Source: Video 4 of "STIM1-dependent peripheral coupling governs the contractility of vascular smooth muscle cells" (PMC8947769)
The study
The authors delete Stim1 only in smooth muscle of adult mice (tamoxifen-inducible Myh11-CreERT2; Stim1 fl/fl) and test what the protein, which sits in the sarcoplasmic reticulum (SR, the internal calcium store), does in contractile artery muscle cells.

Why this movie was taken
It is the knockout half of a pair; Video 3 is a control cell. One muscle cell, freshly isolated from a cerebral artery of a knockout mouse (label "STIM1 KO"), is loaded with the calcium dye Fluo-4 AM, which brightens when cytosolic calcium rises. No stimulus is described for these recordings. Spinning-disk confocal, 100x objective, about 33 frames per second; the printed clock runs from 0.00 to 10.47 s. Single panel, false colour: blue is presumably low signal, with green and warmer colours higher, but no colour key is shown. The paper's figure stills show fluorescence relative to baseline (F/F0); the movie probably does too. Scale bar 10 µm.

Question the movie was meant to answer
In a muscle cell lacking STIM1, does calcium change over time, and if so where, how often, how strongly, how widely and for how long?

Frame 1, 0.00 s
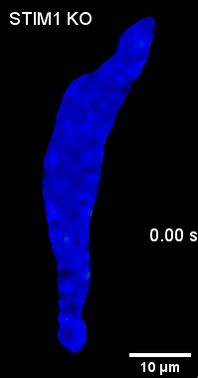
The cell is a contractile smooth muscle cell from a cerebral artery, and its cytosolic calcium is near baseline along its whole length. It is still elongated, roughly 55 µm long and under 10 µm wide, so it is not strongly contracted.

In such cells calcium has two opposing jobs. A cell-wide rise activates myosin through calmodulin and myosin light-chain kinase, constricting the artery. A brief local release through clustered ryanodine receptors, a calcium spark, can instead open nearby BK potassium channels, hyperpolarizing the membrane and favouring relaxation. That coupling depends on SR lying within tens of nanometres of the plasma membrane. STIM1 senses SR calcium and, in many cells, moves to such junctions when stores empty and opens Orai channels. Whether resting arterial muscle needs it for store refilling, for junction structure, or for neither is what the knockout probes.

Fluo-4 is nearly uniform here, with only faint mottling and a few tiny, slightly raised specks, some at the cell margin. These could be small release events or noise; one frame cannot separate them. If the display is F/F0, uniformity means little departure from this cell's own baseline and says nothing about absolute calcium or how full the SR is.

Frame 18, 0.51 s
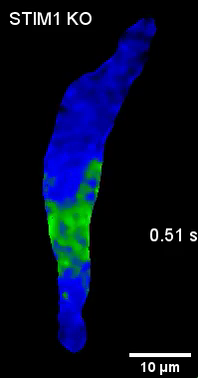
The cell fires a local calcium release that fills its width within about 0.06 s, then begins to subside. It stays near baseline through 0.27 s. A faint patch appears at 0.30 s on the concave margin of the gently bowed cell, in its lower half, and by 0.33 s Fluo-4 is up over about 5 by 8 µm there, brightest near that membrane. At 0.36 s it peaks, having reached the convex margin and roughly 12 µm of the cell's length. It barely lengthens afterwards. By 0.51 s the core is dimmer and patchy, while a strip on the concave margin has advanced toward the upper end.

So quick a crossing is probably too fast for diffusion alone. Ryanodine receptors in peripheral SR probably opened and recruited neighbouring clusters almost together; IP3 receptors or calcium entry remain possible. Reuptake by SERCA, extrusion and diffusion probably cause the fading.

If the source is SR, this store holds releasable calcium without STIM1. The event is wider than a typical spark, yet both ends stay near baseline. The cell's outline is the same in every frame, probably because of an analysis mask, so shortening cannot be judged. The opening specks came and went, so they were probably noise.

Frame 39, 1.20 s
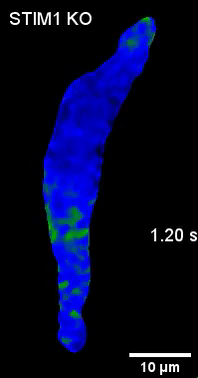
The cell releases calcium again from the same place on the concave margin, and a second site fires at the upper tip. The first event decays to scattered patches by 0.87 s, with brief flickers at its origin near 0.60 and 0.78 s, and its upper strip dies out, so any regeneration was short-lived. By 0.96 s, Fluo-4 flares over about 4 to 5 µm against the concave margin. By 1.05 to 1.08 s it reaches across the cell, while a small patch also lights just above the lower narrowing, and by 1.20 s it has broken into dim patches.

Starts roughly 0.6 s apart suggest a favoured release site, probably a ryanodine receptor cluster in peripheral SR that recruits neighbours. This release is weaker and covers less of the cell than the first, so channels or store may have only partly recovered, although chance could also explain it. Either way, STIM1 is not needed for a second release this soon.

The upper spot, about 2 to 3 µm wide on the concave side of the tip at 1.08 s, drops within 0.03 s and leaves small patches at 1.20 s. Quiet cytoplasm separates it from the lower release, so it probably fired independently.

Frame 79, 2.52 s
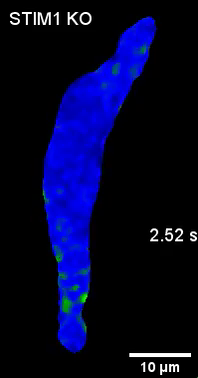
The cell fires a third, stronger release from the same concave-margin site, and activity now travels toward the lower end. The second event's remnants first shift about 10 µm that way between 1.20 and 1.62 s while its origin falls quiet. At 1.77 s Fluo-4 flares over about 4 by 6 µm against the concave margin. By 1.80 s it spans the cell's width and about 13 µm of its length, and reaches its highest level so far. The concave side then falls first, so by 1.86 s the signal is higher along the convex margin. By 2.04 s it has reached the narrowing before the lower tip, and only small patches remain at 2.52 s.

After the near-synchronous start, this looks like a short calcium wave, at roughly 25 µm/s toward the narrowing, probably SR channels recruiting their neighbours. It does not run into the upper half, perhaps because release sites between are sparser or less excitable. A third, larger release within about 1.5 s of the first argues against progressive store depletion without STIM1 so far.

The upper tip also brightens briefly from its concave side at 2.43 s, near its earlier spot, so it is probably a recurrent site too.

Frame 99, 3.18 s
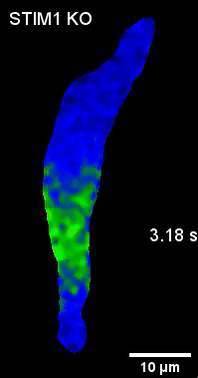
The cell fires a fourth release from its favoured concave-margin site, among the most extensive so far, after a brief separate release at the upper tip. The third wave's remnants fade near the lower narrowing while the tip flares over about 4 to 5 µm at 2.76 s. It is nearly gone by 2.85 s, so the upper end can release calcium even though waves fail to reach it.

A tiny spot on the convex margin at 2.94 s is not the trigger: at 2.97 s Fluo-4 lights over about 3 to 5 µm on the concave margin, where the earlier releases began. By 3.03 s it is up across the cell's width and roughly 15 µm of its length, and a strip has run up the concave margin, its front about 10 µm beyond the start. That is too fast for diffusion alone. Either SR channels recruited neighbours, or several sites fired almost together. The strip suggests that peripheral SR on this side carries release best, though an off-centre nucleus could also hold the rest back.

By 3.18 s the concave side has dimmed more than the convex side. A strong release after a longer pause of about 1.2 s fits store refilling or channel recovery without STIM1.

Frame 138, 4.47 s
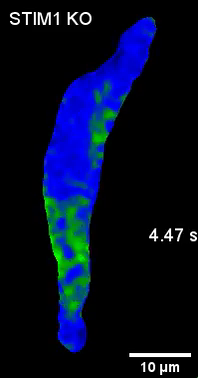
The cell keeps cycling calcium from its favoured lower site, firing twice more, and now also releases it from the concave margin of the upper body. The fourth event lingers, re-brightening near 3.27 s, then breaks into patches by 3.60 s. At 3.72 s Fluo-4 flares again on the concave margin, spans the width by 3.75 s, and by 3.84 s covers roughly 20 µm, just reaching the lower tip. By 4.23 s only patches remain. At 4.29 s the same site fires strongly over about 6 by 7 µm and the rise crosses the width by 4.35 s; the patches at 4.47 s are its decay, higher on the convex side. Channels and store therefore still support release about every 0.6 to 0.8 s without STIM1, assuming the SR is the source.

The upper tip fires at 4.05 s on its concave side and flickers until about 4.3 s. At 4.44 s a new site about 4 µm wide lights on the concave margin of the upper body, and by 4.47 s it has broken into a chain of patches about 14 µm long. The upper body can therefore release calcium, and the active sites in both halves lie along the same margin, perhaps because releasable peripheral SR is richest there.

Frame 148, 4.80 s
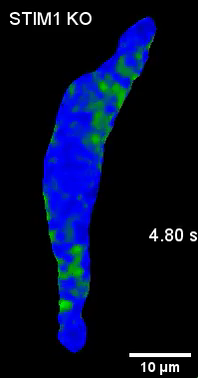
The cell's upper body becomes a strong release site in its own right while the lower half winds down. Weak activity on the concave margin creeps toward the upper end, and scattered patches reach the neck below the tip by 4.62 s. At 4.71 s Fluo-4 flares over about 5 by 8 µm against that margin, in a region that was only patchy 0.03 s earlier. It is already dimmer at 4.74 s and broken up by 4.80 s.

So fast a rise suggests that a group of ryanodine receptor clusters in nearby SR opened almost together, perhaps primed by calcium left from the weaker activity, though IP3 receptors remain possible. The lower half brightens briefly near its upper edge at 4.56 s, again on the concave side, then fades to patches toward the narrowing.

The cytoplasm between the two regions stays mostly near baseline, so they probably fire independently here. The persistent gap is therefore mid-cell, not the whole upper half; a nucleus could explain it. Without STIM1, releasable calcium is evidently available in both halves, at sites strung along one margin.

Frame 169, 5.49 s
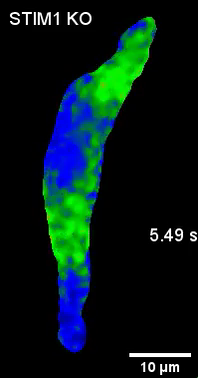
The cell now has both halves releasing calcium at once, and the favoured lower site fires again from the concave margin. A weak release there, about 3 by 4 µm, appears at 4.89 s and has gone by 5.04 s. The upper body then lights along the same margin from about 5.01 s, and the signal extends through the neck into the tip by 5.13 s, fitting SR channels recruiting neighbours.

The lower half is near baseline at 5.34 s, yet at 5.37 s a strong flare covers about 6 by 7 µm at that site, and by 5.40 s it spans the cell's width and about 12 µm of its length. Recurrence at one spot, through weak and strong events alike, supports a stable release cluster rather than several competing starting points.

At 5.46 s a strip of raised Fluo-4 joins the two halves along the concave margin of mid-cell, across about 8 µm that was quiet 0.03 s earlier, then fragments by 5.49 s. Peripheral SR there probably fired almost together, so this margin can couple the halves briefly. The convex side of mid-cell stays quiet, where an off-centre nucleus might lie. Strong release persists without STIM1.

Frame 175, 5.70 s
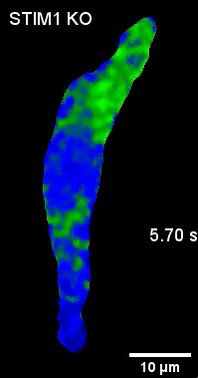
The cell's two halves part ways: the upper body sustains its release while the lower half winds down. The lower flare sends weak patches toward the narrowing by 5.55 s, then breaks up, lasting longest in a thin strip along the convex margin, the side opposite where it began. Falling Fluo-4 there probably reflects release channels closing while SERCA, extrusion and diffusion clear calcium. The late convex strip could be clusters recruited last, or simply slower clearance on that side.

In the upper body, Fluo-4 peaks at the concave margin of the neck, near the tip, at 5.61 s. Signal lower down that margin has thinned by then, but it strengthens again by 5.67 s and reaches farther toward mid-cell by 5.70 s. That rebound suggests renewed SR release rather than slow clearance of one event, so several clusters are probably firing in turn.

The bridge along the concave margin has broken up, leaving mid-cell quiet across nearly its full width. It conducts only intermittently, which an off-centre nucleus alone would not explain; local channel recovery probably also matters.

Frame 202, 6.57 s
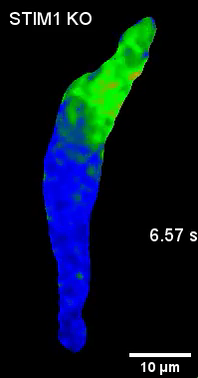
The cell keeps its upper body in almost continuous release while its favoured lower site fires once more and then falls quiet. Fluo-4 rises there from 5.76 s, flares at the concave margin by 5.79 s, only about 0.4 s after the last strong release, and by 5.82 s is up across the width over about 13 µm. It breaks into patches by 6.00 s. A weaker strip about 10 µm long near the concave margin of mid-cell, at about 6.24 s, has nearly gone by 6.42 s, and by 6.57 s the lower half is near baseline.

The upper body dips at 5.82 s, rebuilds through 6.15 s, and reaches its highest level so far at 6.57 s, when about three quarters of its area, including the tip, is raised. Small peaks recur on the neck's concave margin from 6.00 s, suggesting a favoured cluster of SR channels, probably ryanodine receptors, that keeps reopening and recruiting neighbours. Slower clearance could prolong the signal but would not make it rise again.

After more than 6 s, the upper SR, if it is the source, still supports strong release without STIM1. The lower half's quiet could be refractoriness, local depletion or chance.

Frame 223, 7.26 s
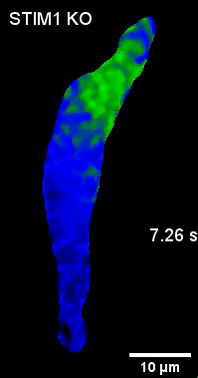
The cell's upper body winds down slowly without switching off, while its lower half has its longest silence since activity began. Fluo-4 in the upper body drops from its 6.57 s high to a patchier, moderate level by 6.93 s, and the favoured spot on the neck's concave margin, still bright at 6.81 s, fades. The core then partly recovers at 7.05 to 7.14 s, peaking farther down that margin, before dimming again. This uneven decline suggests a few SR clusters still opening while SERCA and extrusion gain ground, although slow clearance could account for much of the remaining signal.

A thin strip reaches mid-cell along the same margin at about 6.7 s, and a short one returns at 7.17 s, but neither spreads. Raised calcium next door is therefore not enough to ignite the lower half's site on that same margin, perhaps because its channels are refractory, its store is low, or the two are poorly connected. Depletion without STIM1 is worth considering, but only a renewed release there could test it.

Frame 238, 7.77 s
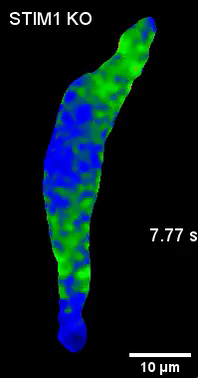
The cell's lower half fires again from its favoured concave-margin site, so its release machinery and store have not been lastingly exhausted without STIM1, if the SR is the source. This half is near baseline at 7.35 s. A spot about 3 µm across lights on the concave margin at 7.41 s, by 7.44 s Fluo-4 peaks there at about the highest local level of the recording so far, and by 7.47 s it spans the cell's width over about 12 µm. A full-sized release after a pause of about 1.6 s fits recovered channels and a refilled store. Chance could also set the pause, because earlier releases after only 0.4 to 0.6 s were also strong.

The front then runs toward the narrowing at roughly 25 µm/s, leading along the concave margin at about 7.6 s, while its origin fades into patches. This again fits SR channels recruiting neighbours, and the wave has not entered the lower tip by 7.77 s. Faint patches on the concave margin of mid-cell preceded the flare, but they were too weak to show that the upper body triggered it. With both halves active at 7.50 s, over 40% of the cell's area is raised, the most so far.

The upper body stays raised but thins toward mid-cell, while small peaks return at the neck's concave margin and near the tip.

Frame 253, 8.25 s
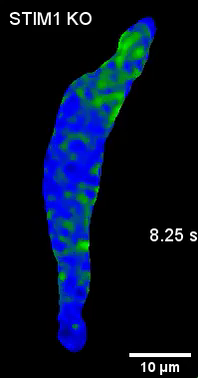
The cell's favoured lower site fires again after only about 0.4 s, and once more weakly, before both halves wind down. At 7.80 s the upper body flares on its concave margin, and at 7.83 s the lower site follows; by 7.86 s Fluo-4 is up across the lower half's width over about 11 µm. Starting from the same place, this shows that its channels, or enough of them, recover within about 0.4 s, so the earlier longer silence probably needs more than refractoriness, such as chance or slow refilling.

Mid-cell stays mostly quiet during that pair, so the close timing could be coincidence. At 8.01 s a spot about 2 by 4 µm lights on the concave margin of mid-cell, and at 8.04 s it has lengthened into a strip about 8 µm long before thinning. The intermittent bridge therefore probably contains its own release sites.

At 8.10 to 8.13 s the lower site gives a weaker release, over about 6 µm along the concave margin, that does not fill the cell. By 8.25 s the lower half is down to scattered specks and the upper body to patches and a marginal strip, probably as SERCA and extrusion outpace release.

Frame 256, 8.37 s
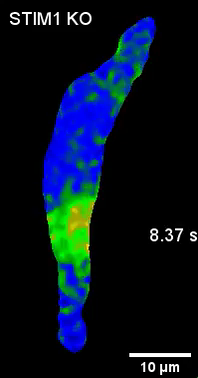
The cell's favoured lower site fires strongly again, about 0.5 s after its last full release and only about 0.24 s after a weak one, while the upper body falls close to baseline. The lower half has only weak patches at 8.31 s. By 8.34 s Fluo-4 flares over about 4 to 5 µm, strongest at the concave margin. By 8.37 s it spans the cell's width and roughly 10 µm of its length.

Filling the width in about 0.03 s is several times faster than the roughly 25 µm/s waves that ran lengthwise, and it resembles the earlier strong releases here, so several SR clusters probably open almost together each time, rather than one front sweeping across. The preceding weak release evidently left most channels and store available, and may even have primed the site.

The upper body's strip is fading as the lower half ignites, so the lower site does not need strong upper activity to fire. Another strong release so soon argues further against lasting store exhaustion without STIM1, assuming an SR source.

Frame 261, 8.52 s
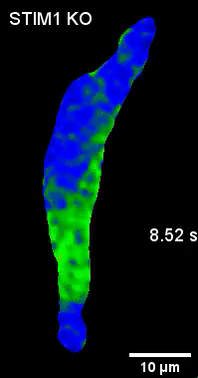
The cell's lower-half release now escapes along the concave margin into the upper body, the clearest crossing of mid-cell so far. The flare's core is already fading at 8.43 s when Fluo-4 rises strongly in a strip along the concave margin of mid-cell. The strip's front advances about 9 µm between 8.37 and 8.46 s. By 8.52 s a further patch lights near the base of the neck, while signal has also spread down to the narrowing and just touched the base of the lower tip.

The strip brightens while its source dims, so fresh SR release probably carries it, not diffusion. At roughly 100 µm/s it is about four times faster than the earlier waves toward the narrowing, suggesting several primed peripheral clusters firing nearly together. The upper patch is almost separate and could have fired alone.

This margin had bridged the halves briefly before, and now does so for longer, so they are coupled at times rather than fully independent. The convex side of mid-cell stays quiet, still compatible with an off-centre nucleus. Without STIM1, release now reaches over roughly 30 µm along one margin.

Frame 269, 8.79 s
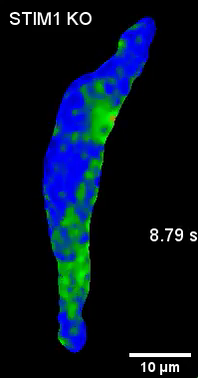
The cell's upper body fires twice from about the same stretch of the concave margin, while the lower-half release shifts toward the narrowing. Fluo-4 rises over about 4 to 5 µm near the base of the neck at 8.64 s and sinks to weak patches by 8.70 s. It returns by 8.76 s, then flares at 8.79 s over roughly 4 by 6 µm, peaking right at the membrane.

Two starts within about 0.15 s suggest either neighbouring SR clusters taking turns or a weak first release that left most channels and store available. The mid-cell strip has thinned to patches, so the second flare probably arose locally; the coupling was brief.

In the lower half, the part nearer mid-cell dims by 8.67 s as the segment above the narrowing brightens to a peak at about 8.70 to 8.73 s, then fades. This rebound fits renewed release farther along rather than passive spread. Without STIM1, both halves remain excitable.

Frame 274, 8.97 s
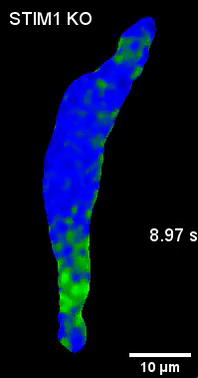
The cell's upper-body release ends quickly, while the segment above the lower narrowing stays active. Fluo-4 in the upper flare drops within about 0.03 s, shrinks toward the concave margin by 8.85 s, and leaves only weak patches by 8.97 s. That brevity is close to a spark: in mouse cerebral artery muscle cells, most sparks last around 40 to 90 ms at half height (PMC3536748). Its clusters probably closed together and calcium diffused away, with SERCA and extrusion helping. The lingering rim could be peripheral SR or calcium entry, but ratio noise at the thin edge could mimic it.

Above the narrowing, Fluo-4 peaks briefly at the concave margin at 8.85 s, dims by 8.91 s, then rises again over about 5 by 8 µm at 8.97 s. This suggests renewed release without STIM1, with only patches entering the lower tip. Weak signal crosses the upper tip's base at 8.97 s, possibly a new start.

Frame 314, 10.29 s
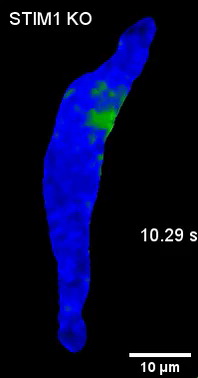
The cell passes through its broadest lull since activity began, then fires a brisk release from the upper body's concave margin, followed by weaker ones. The segment above the lower narrowing stays raised to 9.18 s, with signal entering the base of the lower tip, breaks into patches by 9.39 s, flickers again at about 9.45 s, and is near baseline by 10.05 s. The weak signal at the upper tip's base faded, so it was not a new start. By 9.63 s most of the cell is close to baseline, so SERCA and extrusion can probably still clear calcium without STIM1.

At 9.69 s Fluo-4 flares over about 4 to 5 µm at the concave margin near the base of the neck, and by 9.72 s it has spread about 8 µm along that margin. It falls to patches by 9.84 s, flickers faintly near 9.99 s, and returns at 10.29 s at the same place, smaller and weaker than at 9.69 s. The same SR clusters probably reopened, with fewer channels or less calcium taking part; one pair of events cannot say which.

The favoured lower site has now been silent since 8.34 s, so local depletion there remains possible, though an earlier pause of about 1.6 s reversed.

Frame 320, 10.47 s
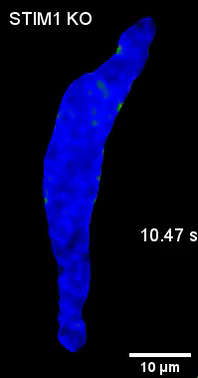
The cell's upper-body release ends without igniting a wave, leaving nearly the whole cytoplasm close to baseline. The flare loses most of its strength within about 0.03 s, lingers as shifting weak patches near the concave margin through 10.41 s, and is essentially gone by 10.44 s. The SR clusters probably closed quickly, with diffusion, SERCA and extrusion clearing the calcium and perhaps a few channels still opening. Its size and brevity are closer to a spark than to the earlier waves. The isolated rim specks at 10.47 s are probably noise.

The lower half stays quiet, so the recording cannot tell a pause from local depletion. Over 10 s, this knockout cell released calcium repeatedly, in the lower half from essentially one place and elsewhere from a few more sites, nearly all along the concave margin, and often as waves. STIM1 thus seems dispensable for such release on this timescale, if the source is SR. Whether its frequency, size or BK coupling is altered needs control cells and electrical recordings, and whether calcium made the cell contract needs an image that shows its true edge.

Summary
This unstimulated artery muscle cell repeatedly raises its calcium locally, most likely as SR release channels open, recruit neighbours and close while SERCA, extrusion and diffusion clear the calcium. In the lower half nearly every release starts at one place, on the concave margin of the bowed cell, and crosses its width within 0.03 to 0.1 s. Strong releases began there at about 0.33, 0.96, 1.77, 2.97, 3.72, 4.29, 5.37, 5.79, 7.41, 7.83 and 8.34 s, with weak ones at 4.89 and 8.10 s. Several then ran toward the lower narrowing at roughly 25 µm/s. The upper tip fired separately at about 1.08, 2.43, 2.76 and 4.05 s. From 4.44 s the upper body's concave margin became active, and the upper body stayed raised, with dips, from about 5.1 to 8.2 s, peaking at 6.57 s while the lower half was quiet. Signal bridged mid-cell along the concave margin at 5.46 s and, more fully, at 8.43 to 8.52 s. Most of the cell was near baseline at 9.63 s. An upper site fired at 9.69 s and more weakly at 10.29 s, and the cell was quiet again by 10.47 s. The source is inferred, since nothing here blocks the SR or calcium entry.

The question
Yes, calcium changes. The lower half released 13 times in 10.47 s, its strong releases usually 0.4 to 1.2 s apart with one pause of 1.6 s, and the upper body had several brief events plus one episode of about 3 s. Spread ranged from 3 to 5 µm to about 30 µm; at most 43% of the cell's area was raised at once, at 7.50 s. At the lower site a release usually lasted under 0.25 s at half height, with patchy remnants for up to about 0.6 s. Compare 0.00 s (baseline), 0.36 and 1.80 s (strong lower releases), 6.57 s (upper only), 8.52 s (crossing) and 10.47 s (recovery). Strength is answered only in rank, because no scale is shown: the highest local levels came at 1.80 and 7.44 s. Video 3's control cell, shown in the same palette, fires only about five brief flares in 9.3 s, with on average 2% of its area raised against 16% here. That is one cell each, and the display scales may differ, so it cannot show what losing STIM1 changes.

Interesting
1. One membrane-side site starts the lower releases, and most upper release and both bridges also follow the concave margin. Denser or better connected peripheral SR there, with an off-centre nucleus on the convex side of mid-cell, could explain this. The pattern is sure, the cause a guess; the control cell's flares also favour its concave side. Nuclear and SR dyes imaged with Fluo-4 would test it.

2. Many releases are broader than typical sparks, about 2.8 µm wide at half height in control mouse cerebral artery cells (PMC3536748). Loss of STIM1 reduces SR-membrane coupling sites in this muscle (PMC8947758), which might let calcium spread inward, or the store might be overfull; ordinary waves in a loaded or stressed cell are equally possible. Confidence is low. Compare many control and knockout cells, blocking ryanodine and IP3 receptors separately, and measure SR calcium with caffeine.

3. The lower site fired strongly after pauses as short as 0.4 to 0.5 s, and longer pauses did not reliably give larger releases. So neither slow refilling nor refractoriness alone sets the timing, and store refilling here seems not to need STIM1; contractile arterial muscle is reported to have little or no store-operated entry anyway (PMC8947758). Confidence is moderate. SR calcium imaged alongside cytosolic calcium would tell. Contraction cannot be judged, because the outline never changes and is probably a fixed mask; unmasked length measurements are needed.

